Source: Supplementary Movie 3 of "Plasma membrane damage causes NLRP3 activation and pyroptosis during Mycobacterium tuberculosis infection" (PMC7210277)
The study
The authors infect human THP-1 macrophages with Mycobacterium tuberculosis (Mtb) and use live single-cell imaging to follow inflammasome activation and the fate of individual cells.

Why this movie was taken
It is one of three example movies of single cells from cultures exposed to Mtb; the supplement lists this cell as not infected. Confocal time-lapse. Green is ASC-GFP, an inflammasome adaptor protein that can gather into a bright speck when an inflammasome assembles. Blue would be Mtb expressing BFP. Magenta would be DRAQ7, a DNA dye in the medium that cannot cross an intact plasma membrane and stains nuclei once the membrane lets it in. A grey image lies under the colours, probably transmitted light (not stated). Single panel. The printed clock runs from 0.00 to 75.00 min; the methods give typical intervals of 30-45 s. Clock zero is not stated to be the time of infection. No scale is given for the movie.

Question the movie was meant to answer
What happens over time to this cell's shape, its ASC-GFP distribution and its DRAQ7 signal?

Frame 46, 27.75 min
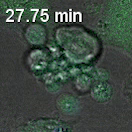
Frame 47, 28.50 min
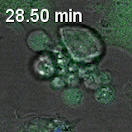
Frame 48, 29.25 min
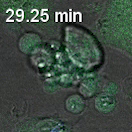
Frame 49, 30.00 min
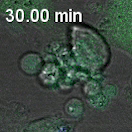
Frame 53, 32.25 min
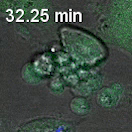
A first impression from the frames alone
A round bleb becomes a sharp-cornered wedge with straight sides and stays angular for about 45 min. Seen: the lobe is a near-perfect sphere at 25.50 min, angular by 28.50 min, and keeps a straight side and a corner to 75 min while other lobes bulge, round up and later flatten. It shortens and becomes blunt only late. Known: pressure alone rounds an unsupported membrane. Inference: something resists rounding, such as a substrate or neighbour-lamella anchor at the corner, a rebuilt actin or microtubule array, or a retraction fibre under tension.

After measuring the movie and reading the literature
Round lobe on dying macrophage turns sharp-cornered
In the one filmed macrophage that dies by apoptosis, its largest bulge (one lobe of one cell) changes from round to a wedge with a straight side and a sharp corner that slowly blunts over tens of minutes; what holds that shape was not tested and cannot be told from this movie.

First, what could not be tested: there is no z-stack, actin, tubulin or adhesion marker, no perturbation, and only this one movie of a described apoptotic cell. No mechanism is shown. Everything below concerns 1 lobe of 1 cell.

The cell starts blebbing at about 23 min. Its largest lobe is round at 25.50-26.25 min, then becomes a wedge. The sharpest angle on its free edge is 135 and 142 degrees in the two round frames, 105-116 in 6 of 6 sampled frames at f47-54, 83-94 in 8 of 8 at f56-76 (about 34 to 47 min), and 116-123 at the end. The left side is nearly straight in 6 of 6 sampled frames at f53-64. Against this, six small round control blebs read 101-134 degrees, so only f56-76 is cleanly sharper than every control; the side bows at f47-51, f72, f76 and f80; and one straightness control failed. The corner is therefore real but progressively blunting, and its 45-minute persistence rests partly on the eye.

Two corrections. The wedge follows a stage with two overlapping round outlines (27.00 min) and a notched outline (27.75 min), so joining or overlap is involved. And the corner moves: about 12 px, roughly 3.5 micrometres, out and back in 2.25 min, with background shift of 0-1 px, although the drift test failed its imposed-shift control in x. A rigid anchor then is disfavoured; an elastic tether is not, and the tip stays nearly put from about 31 to 46 min.

Is it projection? GFP enters the corner in 9 of 9 sampled frames among f57-60 and f68-88, but scarcely at f49 and f53, weakly at f64 and f101-121, and always less than mid-lobe. A fold or overlap stays open, about 30%. An internal scaffold (cortex or residual cytoskeleton) is my leading reading at about 40%, anchoring about 25%, artefact under 5%.

Fig. 1f shows this cell, with the wedge at +10 min and the blunted lobe at +90, without comment. None of 5 other movies sampled shows a wedge, but none is described as apoptotic. The nearest work opened is the review PMC5713361 on irregular apoptosis with microtubule spikes; bleb cortex assembly and retraction are known. What is left as new is the description of a single sharp-cornered lobe: a mild curiosity.

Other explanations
1) Two overlapping lobes or a fold seen in projection, about 30%. For: overlapping outlines at f45; weak corner GFP at f47-53, f64 and f101-121. Against: transmitted and GFP outlines broadly agree at about f57-100; one edge persists for tens of minutes. Needs a z-stack; not run. 2) Anchor or contact at the corner (substrate, retraction fibre, neighbour lamella), about 25%. For: lobe adjoins or overlies faint neighbour GFP; x within about 6 px at f51-76. Against: 10-12 px excursion at f47-51, no fibre seen (no positive control was run for fibre detection). An elastic, moving or out-of-focus tether is not excluded. Needs adhesion label or ablation; not run. 3) Imaging artefact, under 5%: blebs on the same cell look round in the same frames (by eye) and the shape persists over 70 frames; motion during scanning could still contribute to the double outline at f45.

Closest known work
Nearest opened: PMC5713361 (passages; review), irregular-shaped apoptosis with irregular apoptotic microtubule network, protrusions and microtubule spikes. Same: non-round, cytoskeleton-supported dying adherent cells. Differs: whole-cell shape, other cell lines and genotoxic drugs, and that form is said to lack blebbing, whereas this cell blebs strongly. PMC3989058 (opened; review): spherical blebs assemble cortex, then retract; no wedge in passages read. PMC4632591 (opened; model): retraction needs cortex retraction plus membrane shrinkage, may wrinkle; axisymmetric, no corner. PMC4490561 (opened): apoptotic THP-1 monocytes make small blebs, then thin beaded protrusions; same line, different structure. PMC12401683, PMC6288192: search openings only. Left as new: only the description of one sharp-cornered lobe among round ones.

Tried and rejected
Whole-trace circularity: dropped, the base contour runs into the cell body and clock text captured the trace at f42-44. Corner angle on 6 small round blebs as control: 101-134 deg, overlapping early and late wedge values, so it separates only f56-76. Straightness control on f42 failed; f43 gave 2.2 px. Drift: first script error, later estimates unstable, imposed-shift control recovered y but not x, so tip motion is not drift-corrected and the f47-51 excursion rests on a patch estimate of 0-1 px. Fibre from the tip: none seen in averaged frames, no positive control. A rigid immobile anchor at f47-51 is disfavoured, not excluded. DRAQ7 was not measured.

